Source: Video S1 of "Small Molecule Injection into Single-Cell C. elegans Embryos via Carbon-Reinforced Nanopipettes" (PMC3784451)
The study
The authors make fine quartz pipettes lined inside with carbon (carbon-reinforced nanopipettes, outer tip about 135 nm) to deliver small molecules into C. elegans embryos, which have a tough eggshell and permeability barrier, at chosen times in development.

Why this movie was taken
It shows the injection procedure in real time on a single one-cell embryo. Imaging is DIC only, one panel, with no fluorescent marker. The future anterior end is to the left. The nanopipette works from the left; a wider quartz holding pipette (tip about 15 µm), which can apply suction, works from the right. Strain and any injected solution are not stated for this movie. Images were taken at 2 frames per second; the printed clock runs from 0 to 66.5 s. The caption gives the scale bar as 20 µm, but the embryo would then measure over 80 µm, against a usual length of about 50 µm, so the scale is uncertain.

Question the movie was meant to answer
How do the embryo and its eggshell respond to the two pipettes during the procedure, and how long does each step take?

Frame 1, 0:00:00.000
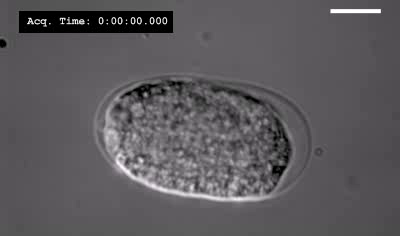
This is a one-cell C. elegans embryo, a single large cell sealed inside a protective coat. From other work, the outer eggshell is stiff, with a vitelline layer, a chitin layer and a proteoglycan layer. A separate lipid-rich permeability barrier inside it, completed around the end of meiosis, keeps out most small molecules. Beneath lies the plasma membrane with its actomyosin cortex, which normally polarizes the zygote before its unequal first division. The experiment asks whether a very fine tip can pierce these layers without bursting or badly deforming the cell.

At time zero neither pipette is in view, so this is the undisturbed reference. The shell is a smooth, unbroken oval, and the cell has no division furrow. Fluid-filled space separates cell from shell, widest at the blunt posterior end and narrow at the anterior, so the shell rather than the cell should take the first contact. The cytoplasm is packed with granules, mostly yolk and lipid in such embryos, which give the DIC texture. No pronucleus stands out clearly as a granule-free disc. Small smooth patches at the anterior margin could be a pronucleus or polar body, or just clear cortical cytoplasm, so the exact stage, probably early, remains open.

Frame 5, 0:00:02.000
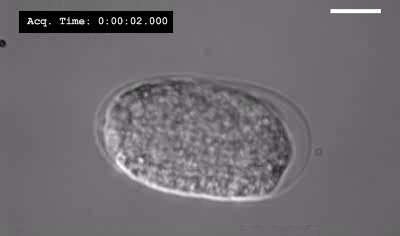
The zygote and its shell do not visibly respond over these two seconds, and neither pipette has yet touched them. The shell outline, the posterior fluid space and the cell's flattened rear margin all stay put, and recognisable granules and the smooth anterior patches keep their positions. The paler, softer cytoplasm at the end of the interval is not granule loss or clearing, because the background brightens at the same moment, which points to a change in illumination or optics.

This still cytoplasm says little about the cell's stage. In other work, polarizing zygotes stream cytoplasm at only several micrometres per minute, about 0.2 µm in two seconds, too little to see here. Loose particles in the medium shift while the embryo stays in place, so it is probably resting on or lightly stuck to the surface. That makes this a steady baseline: later rapid displacement or indentation could reasonably be attributed to the pipettes.

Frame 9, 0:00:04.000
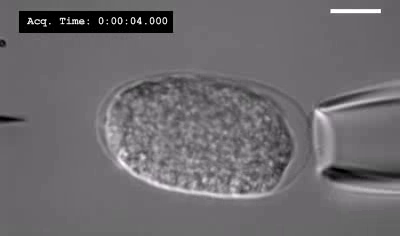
The embryo begins to feel the holding pipette before clear contact. Cell, shell and posterior fluid space shift together as one unit by about 1.6% of the embryo's length, roughly 0.8 µm if the embryo is a typical 50 µm long, without visible indentation, so the coat and its contents behave as one loosely held body.

Most of the shift begins between 3.0 and 3.5 s, while the pipette mouth is still about 5 µm from the shell, and it continues as the mouth arrives beside the posterior shell at 4.0 s. The shift is mainly sideways, in the direction in which the pipette itself sweeps, with only about half as much movement toward the mouth. Flow stirred by the moving pipette is therefore the likeliest cause. Gentle suction could add the smaller component toward the mouth, but firm capture is not yet shown. Such easy displacement supports loose attachment to the surface.

The nanopipette now waits about a third of an embryo length from the anterior shell, which it has not touched. The anterior patches look less distinct, but a small tilt or focus change could explain that.

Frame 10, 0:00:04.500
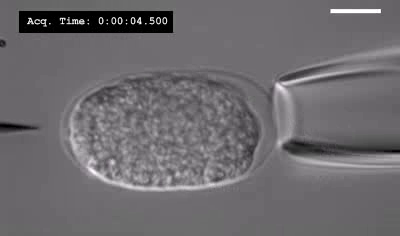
The embryo is now mechanically coupled to the holding pipette, which carries it toward the nanopipette. Within half a second, cell and shell travel anteriorly by about 15–17% of the embryo's length, roughly 8 µm if the embryo is a typical 50 µm long. The nanopipette moves the opposite way at the same time, so this is transport of the embryo rather than a shift of the whole view.

The pipette also moves sideways, and the posterior pole follows while the anterior swings slightly the other way, turning the long axis by roughly 10°. Pushing alone could drive the forward motion, but the sideways following suggests grip from suction or friction. The surface is offering little resistance.

The shell keeps its length and shows no clear indentation at the mouth. The bright anterior granules turn with it, so the zygote is carried along without obvious slip. The cell's rear margin looks more irregular and its fluid gap slightly narrower, perhaps from mild deformation or from a roll exposing another profile. The nanopipette also advances, leaving about a tenth of an embryo length before the anterior shell, still untouched.

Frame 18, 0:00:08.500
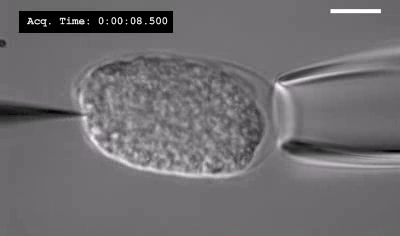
The anterior coat is now bearing the load of the nanopipette tip, and the embryo yields mainly by moving as a whole. Until 7.0 s the embryo hardly moves while the tip comes almost to the shell, backs off and realigns. By 7.5 s the tip has crossed the shell outline and the narrow fluid gap to reach the cell margin, and the embryo begins to shift. By 8.0 s the shell bends inward around it and the cell margin flattens locally. So the stiff coat is not perfectly rigid under such a concentrated load.

As the tip moves sideways, the anterior pole follows while the posterior stays near the holding pipette, tilting the embryo by about 10°. This pivoting shows that the tip is engaged with the coat and that the rear support allows rotation.

The tip overlaps the cell's edge, but piercing is unproven; a dimple, or a tip lying above or below the margin, would look similar. No cytoplasm leaks out. The narrower posterior fluid gap probably means that the cell has been pushed slightly rearward inside its shell, though a roll could contribute.

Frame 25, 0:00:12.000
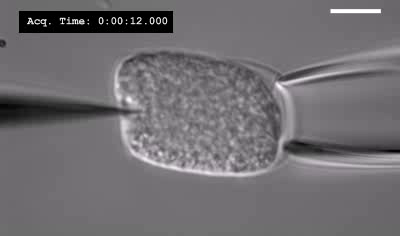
The eggshell and zygote are now being squeezed along their length between the two pipettes, with the coat flexing rather than failing visibly. The tip advances fastest between 9.0 and 9.5 s, and nearly half of its advance falls between 9.0 and 10.0 s: the tip drives rearward, the anterior pole folds into a sharp dimple around it, and the embryo is pushed back against the holding pipette. The advance then slows but continues steadily, and by 12.0 s the embryo is about 15% shorter without clearly widening.

The fluid space takes up much of the squeeze: the posterior gap nearly disappears and the cell's rear margin flattens against the shell at the mouth. Any volume not accounted for may have bulged out of the focal plane.

The tip now appears roughly a tenth of an embryo length inside the anterior margin. The dimple becomes shallower and the anterior face blunter as the tip goes on advancing, so the outer shell may have given way and slid along the shaft. Without an abrupt recoil or leakage, though, piercing remains unproven; the inner membranes could still be stretched ahead of the tip.

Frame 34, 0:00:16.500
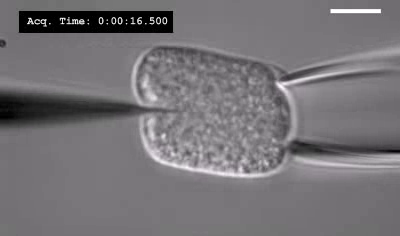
The embryo is still being compressed, but the tip now gains depth faster than the anterior shell gives way, which strengthens the case that the outer coat has been breached. The tip advances steadily by roughly 9 µm, if the embryo was originally about 50 µm long. About half of that pushes the anterior pole rearward, shortening the embryo by nearly another tenth with slight widening. The rest nearly doubles the tip's apparent depth, to about a quarter of the present length, while the shell keeps only a shallow notch around the shaft.

From about 15 s, the cell draws away from the anterior shell on both sides of the shaft, and a fluid space opens there as the posterior space stays nearly closed. Fluid has probably shifted forward around the cell, although medium entering beside the shaft is possible. This separation suggests that the permeability barrier or plasma membrane is being dragged inward, perhaps still intact over the tip. The zygote neither leaks nor recoils visibly, so entry into the cytoplasm remains unproven.

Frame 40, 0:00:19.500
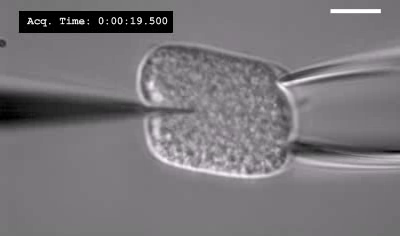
The nanopipette now penetrates more than it compresses, and the zygote then reaches its most compressed state. The tip advances by about 3 µm, if the embryo was originally about 50 µm long, mostly before 18.0 s. Roughly two thirds of that becomes apparent depth, now nearly a third of the present length, while the anterior shell retreats only slightly. This fits a shaft sliding through an existing opening in the outer coat.

The anterior granules on either side move back much less than the tip, and the cell margin forms no broad funnel, so any membrane still stretched over the tip must be a narrow sleeve. Cytoplasmic entry therefore looks more likely, though unproven.

From about 18.5 s the tip nearly stops. Between 19.0 and 19.5 s it backs off by about 0.3 µm, and the cytoplasm moves forward by nearly as much, so a slight easing has begun without leakage at the anterior. A faint patch appears behind the posterior shell, inside the holding pipette, at 18.0 s and stays. It is probably debris, but a small leak cannot be excluded. Nothing yet shows injection.

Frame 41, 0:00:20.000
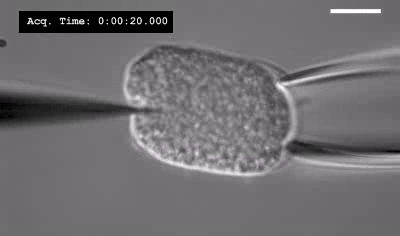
The compressed zygote springs partly back as the nanopipette is abruptly withdrawn. Within half a second the tip retreats by roughly 7 µm (same 50 µm assumption) and the anterior shell moves forward by about half as much. The embryo lengthens by nearly a tenth while its posterior pole stays at the holding pipette, so much of the earlier deformation was elastic. Friction on the shaft may also be pulling the anterior coat forward, but the tip still slides through it, its depth falling to about a fifth of the embryo's length.

The cell margin returns close to the anterior shell on both sides of the shaft, closing the fluid space there, while small gaps reopen around the posterior shoulders. Fluid has probably flowed back rearward around the cell. This reversal supports inward dragging by the tip as the cause of the anterior gap, but does not show whether the membranes were pierced. The granular cytoplasm remains contained, with no visible leakage.

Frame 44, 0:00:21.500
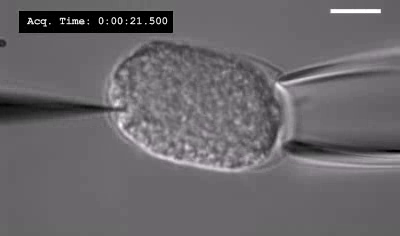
The coat releases most of its remaining inward load and the zygote moves back toward its original shape as the nanopipette withdraws further. The tip retreats by roughly 9 µm (same 50 µm assumption), fastest between 20.5 and 21.0 s, then nearly stops. The anterior shell follows by only about half as far, so the embryo lengthens by about another tenth while the tip's apparent depth falls to about a tenth of its length.

The notch around the shaft rounds out, without a cone of shell being drawn outward, so elastic recovery explains the lengthening better than pulling by friction. The cell also slides or relaxes forward inside the coat: its rear margin leaves the posterior shell and the fluid space there reopens, while a thin anterior gap becomes visible again.

The tip still overlaps the anterior granular cytoplasm, and the cell margin remains slightly notched beside it, so a membrane sleeve is still possible. No cytoplasm visibly escapes, but with the shaft in place, that does not test whether a hole would seal.

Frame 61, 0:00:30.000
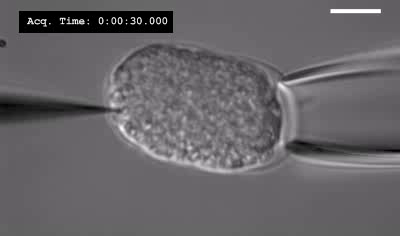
The zygote's surface slowly loosens from its coat and becomes uneven while the nanopipette stays almost parked at the anterior end. From about 24.5 to 26.0 s onward, shallow scallops develop along both flanks and the rear margin grows irregular, while the outer shell keeps a smooth outline. Narrow fluid gaps become clearer along the flanks, so the surface under the shell is changing, not the shell itself.

Slack membrane left after the squeeze could buckle this way. Actomyosin contraction, either normal early-zygote ruffling or a wound response, could also contribute, as could water loss through a breached permeability barrier. A slight roll or focus change might exaggerate the gaps, and DIC cannot separate these causes.

The tip backs out only another 1–2 µm (same 50 µm assumption), while the anterior shell barely moves, so elastic recovery is largely finished here. The cell neither swells nor visibly leaks. That argues against a large injected volume, but a small delivery would be invisible.

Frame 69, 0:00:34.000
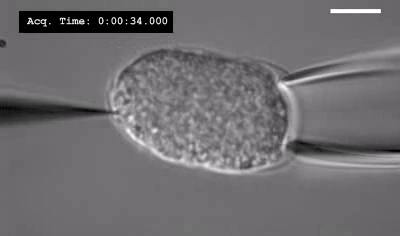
The zygote settles rearward in its coat and slides most of the way off the nanopipette tip, which now overlaps only the cell's anterior margin. Movement starts slowly at about 31.5 s and speeds up after 32.0 s. The tip then retreats by only about 1 µm (same 50 µm assumption), while the anterior shell moves about 1 µm the opposite way. The shaft therefore does not drag the shell outward; easing of friction on it probably lets holding suction draw the embryo rearward.

The cell moves farther than its shell or the tip: anterior granules shift nearly 2 µm together, and the rear margin advances about as far, narrowing the posterior fluid space. Much of the loss of tip depth, from about 3 to 1 µm, therefore comes from the cell moving away from the tip. The rear margin also becomes smoother and rounder, so some of its earlier irregularity was probably slack taken up as the cell relaxed, rather than progressive shrinkage from water loss. A small focus change could contribute, and flank unevenness persists.

No cytoplasm escapes visibly at the anterior edge. That fits either an unpierced membrane or a tiny hole that sealed or remains plugged by the tip.

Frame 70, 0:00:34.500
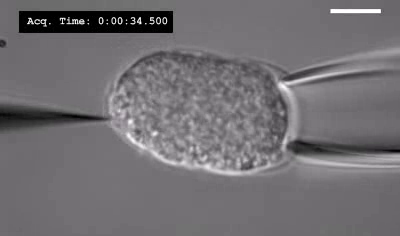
The zygote's anterior pole is still coupled to the nanopipette, although the tip now appears clear of the granular cytoplasm. As the tip backs out by nearly 2 µm and swings sideways by about as much (same 50 µm assumption), the anterior granules and nearby margins follow it sideways by roughly half that distance. The anterior shell also creeps outward slightly, while the posterior end stays seated at the holding pipette. The embryo therefore pivots by 1–2°, with cell and coat turning together.

This following suggests that the tip is still lodged in, or sticking to, the outer coat. A tip caught in a hole would move it this way, but adhesion or friction at the surface could too, so piercing remains unproven. No strand of membrane follows the tip and no cytoplasm visibly escapes, but a tiny hole could be sealed or too small to resolve.

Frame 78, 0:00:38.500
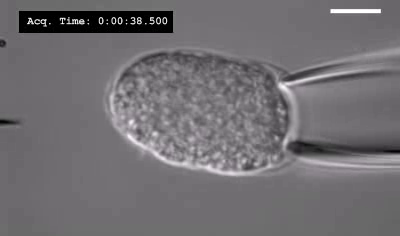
The zygote is now free of the nanopipette and stays intact inside its coat. By 35.0 s the tip has separated cleanly from the anterior shell. By 36.0 s it has backed away by about two fifths of an embryo length, where it almost stops. Contact therefore ends within about half a second. The cell settles rearward by only about 0.4 µm (same 50 µm assumption) at that moment and then hardly moves, so little elastic load remained at the tip.

The anterior surfaces are smoothly rounded where the tip had been, with no trailing membrane, cytoplasmic plume or growing bleb over the next 3.5 s. This is the first leak test without a shaft that could plug a hole. It shows no large open wound under outward pressure, but cannot distinguish an unpierced membrane from a tiny hole that closed or does not visibly leak.

The granular cytoplasm shows no local clearing, and the uneven flank persists, so that irregularity does not depend on the tip's presence. The posterior pole remains seated at the holding pipette, consistent with suction or adhesion.

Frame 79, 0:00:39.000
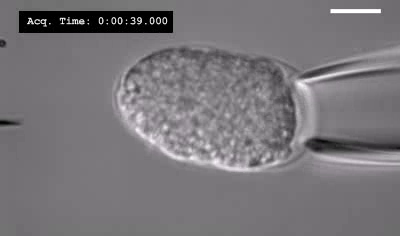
The holding pipette now pulls on the embryo instead of supporting it from behind, and the coat is drawn toward the mouth while the cell lags inside. In half a second the pipette backs away by about 4 µm (same 50 µm assumption), while the anterior shell moves only about 2 µm. The posterior shoulders stay attached to the lips and are drawn into a taper, which shows a real grip, most likely suction. The posterior pole itself is hidden in the bright rim of the mouth; if it follows the pipette fully, the coat lengthens by roughly 5%.

The anterior half is probably held back by viscous drag or weak surface adhesion. The zygote also moves only about 2 µm, so its rear margin falls behind the mouth by more than 2 µm and fluid has probably shifted rearward. The cell is therefore not firmly bonded to the posterior coat. The granule pattern changes sharply in the same half second, and a smooth patch bordered by dark spots comes into view near the anterior margin, so the embryo has also rolled or the focus has moved. That makes small changes of length or gap uncertain.

The anterior end shows no plume or bleb as the coat is loaded. Any puncture remains too small, or too well closed, to leak visibly.

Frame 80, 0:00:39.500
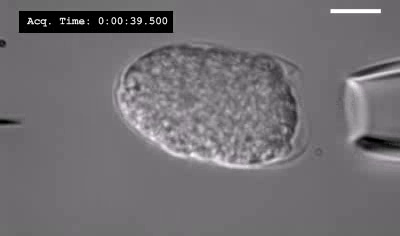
The embryo is now free of both pipettes, and the part of its coat drawn toward the mouth relaxes. Within half a second the holding pipette retreats by about 13 µm (same 50 µm assumption), leaving a clear gap. The anterior shell barely moves, so the grip was reversible: suction was probably cut, or the pull overcame it. Surface adhesion or drag could then have kept the embryo in place.

The taper disappears, and one posterior shoulder fills out to a smooth curve, which fits elastic recovery of stretched coat. The other shoulder keeps an angular corner where the shell had met the pipette lip, so the recovery is only partial so far. The distance recoiled by the posterior pole cannot be given, because the pipette rim hid it during the pull. The cell's rear margin hardly shifts, and a fluid space is clearly visible between it and the shell.

Neither pole shows a plume or bleb, so the zygote survives release without visible rupture, while delivery remains untested.

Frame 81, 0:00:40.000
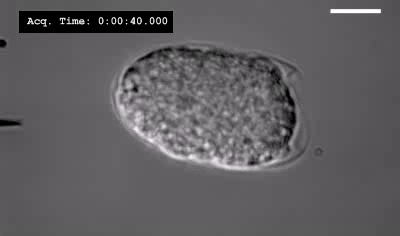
The unsupported embryo holds its place and nearly all its shape as the holding pipette leaves the field, so the fast recoil was essentially over by 39.5 s. The embryo moves back by only about half a micrometre (same 50 µm assumption) and does not follow the pipette, which fits complete release.

The coat has not regained a smooth oval. One posterior shoulder keeps its angular corner, with a faint oblique line in the fluid space beneath it. This could be a crease in the shell or a fold of an inner layer, made either by the pipette's rim during the squeeze or by suction during the pull, and it may relax slowly or persist. The embryo's outline is also about 8% shorter than at the start, although an out-of-plane tilt could mimic this.

The anterior fluid gap looks slightly wider, by less than 1 µm. The cell rim and granules also gain contrast as the background darkens, so a focus or illumination change may explain both. The zygote shows no plume, bleb or local clearing at either pole.

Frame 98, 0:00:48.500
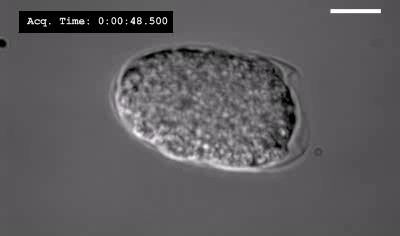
The freed zygote stays intact and almost stationary, but its surface keeps slowly reshaping under a nearly fixed coat. Along one anterior flank a shallow fold deepens gradually, most clearly after about 44 s, and a narrow fluid gap becomes easier to see between cell and shell. With both pipettes off the embryo, neither is pressing this fold in. Cortical actomyosin contraction, as in normal early ruffling, is a good candidate, although slow water loss or relaxation of slack membrane remains possible.

The angular posterior shoulder and oblique line persist, at most slightly softened, so this part of the coat has not recovered with the fast elastic recoil. It may be a lasting crease or a slowly relaxing inner layer.

The nanopipette leaves the field by 46.0 s without disturbing the embryo. More than 13 s after the tip separated, the anterior pole shows no bleb, plume or spreading clear zone, extending the evidence against a large open wound. The smooth anterior patch looks rounder, but its identity is still uncertain.

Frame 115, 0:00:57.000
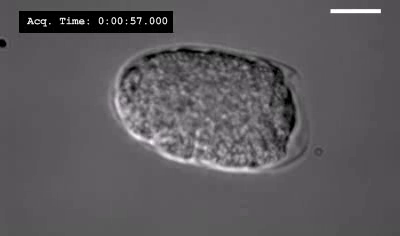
The zygote's surface folds more sharply while its coat stays almost fixed. On the flank that was already creased, the first fold narrows into a notch. A second fold, nearer mid-length, has a faint line running inward from it by about 51 s; fold and line sharpen at about 53–54 s and are clearest near 57.0 s. The rear margin also becomes more notched near the creased shoulder. These narrow, local folds deepen over seconds without obvious shrinkage of the whole cell, so cortical actomyosin ruffling now looks more likely than water loss. Buckling of slack membrane or a slight focus change could still contribute, and a wound response cannot be excluded. The folds do not span the cell, so they are not a division furrow.

The anterior patch now has a clearer oval border, roughly 4–5 µm across (same 50 µm assumption). It could be a young maternal pronucleus: in other work the maternal pronucleus forms at the anterior end, after polar-body extrusion and while the cortex contracts strongly [PMC2323969]. A polar body remains possible.

More than 20 s after the tip separated, no bleb or plume appears at the anterior pole.

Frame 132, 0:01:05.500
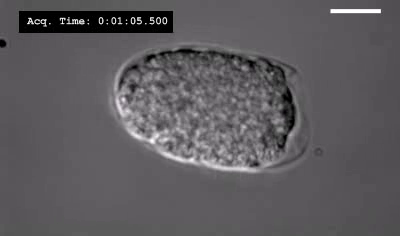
The zygote's surface keeps remodelling, but now some folds relax while others form, under a coat that hardly moves. The mid-length fold becomes shallower and the thin line running inward from it fades gradually from about 58 s onward, while the more anterior fold persists. Near the creased posterior shoulder, the cell edge becomes more scalloped, with small rounded lobes. A fold that partly reverses fits transient actomyosin ruffling better than steady water loss. Overall granule contrast stays steady, so a large focus drift is unlikely to explain the fading, though a small one could exaggerate it.

The anterior patch no longer has a clear oval border and blends into several smooth areas, so the pronucleus suggestion is weakened.

About 30 s after the tip separated, the anterior pole still shows no bleb, plume or clearing, and the cell has not obviously shrunk. The posterior crease also persists. The zygote has therefore survived the roughly 27 s of tip contact without gross rupture, but membrane entry, delivery and later development remain untested.

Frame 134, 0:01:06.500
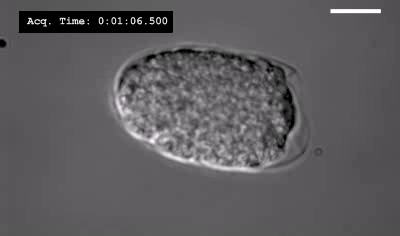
The zygote and its coat do not visibly change over this last second. The anterior flank fold, the scalloped rear margin and the creased posterior shoulder all persist, and recognisable granules keep their positions apart from slight flicker in their contrast. The cortical reshaping of the past half minute is therefore too slow to resolve in one second, unlike the coat's elastic recoil, most of which took half a second. This pause does not show that ruffling has stopped.

The movie ends about 31 s after the nanopipette separated, with the granular cytoplasm contained, the posterior fluid space open, and no bleb or plume at the anterior pole. The embryo thus tolerated strong compression and release without gross rupture, although the crease shows that its coat did not fully recover. Any small hole could have closed or could be leaking too little to see. Without a tracer or later divisions, cytoplasmic entry, delivery and continued viability remain unproven.

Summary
A one-cell zygote rode inside a flexible, largely elastic coat that carried the pipettes' loads while fluid shifted around the cell. The holding pipette reached the posterior shell at about 4.0 s, after its approach had already nudged the embryo sideways, and moved the embryo forward by 4.5 s. The nanopipette met the anterior coat by 7.5 s and dimpled it from 8.0 s. From about 8.5 to 19 s it squeezed the embryo lengthwise and gained depth, reaching nearly a third of the shortened length. As the tip withdrew between 19.5 and 21.5 s, the embryo sprang back. The tip then stayed near the anterior edge while the zygote later slid rearward off it, and it separated by 35.0 s, after about 27 s of contact. At 39.0 s the holding pipette drew the posterior shoulders into a taper; it released by 39.5 s, leaving an angular shoulder. Surface scalloping, visible from about 25 s, continued after release as some folds deepened and one partly relaxed. No plume or bleb appeared by 66.5 s, but piercing and delivery remained unproven.

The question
The movie answers this partly. It clearly shows mechanical response and timing: capture and positioning take about 1–2 s, approach and alignment about 3 s, the main advance about 10 s, fast withdrawal 2 s, the shallow hold about 10–11 s, final exit about 3 s and holding-pipette release under 1 s. Frames at 12.0 and 19.5 s show compression, 20.0–21.5 s elastic recovery, 34.0–35.0 s tip exit, and 39.0–40.0 s release with incomplete coat recovery. The zygote stays grossly intact through 66.5 s. The movie does not show when, or whether, each layer was pierced, whether solution was delivered, whether a hole sealed, or whether the embryo later divided.

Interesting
1. The coat recovers unevenly. Most anterior indentation reverses within about 2 s, but the posterior crease persists for 27 s, and the embryo's outline is about 8% shorter after release than at the start. The pipette rim during the squeeze, or suction during the pull, may damage an inner layer. I am confident of the crease, much less of true shortening, because the optical section changes at 39.0 s and an out-of-plane tilt could mimic it. Rim-contact and suction-only controls with labelled chitin and permeability barrier would test this.

2. The zygote's surface keeps folding after release. Normal actomyosin ruffling is the leading guess, with moderate to low confidence; wounding, slack membrane or water loss could contribute. Myosin and membrane reporters in injected, squeezed-only and untouched embryos, with actin inhibition in permeable embryos, could separate these.

3. The anterior fluid space opens during deep advance and closes on withdrawal, suggesting that the tip drags an inner membrane. The gap change is clear; the membrane explanation is moderately likely. Membrane and barrier markers with a tracer in the pipette would show whether a sleeve forms, breaks or seals.

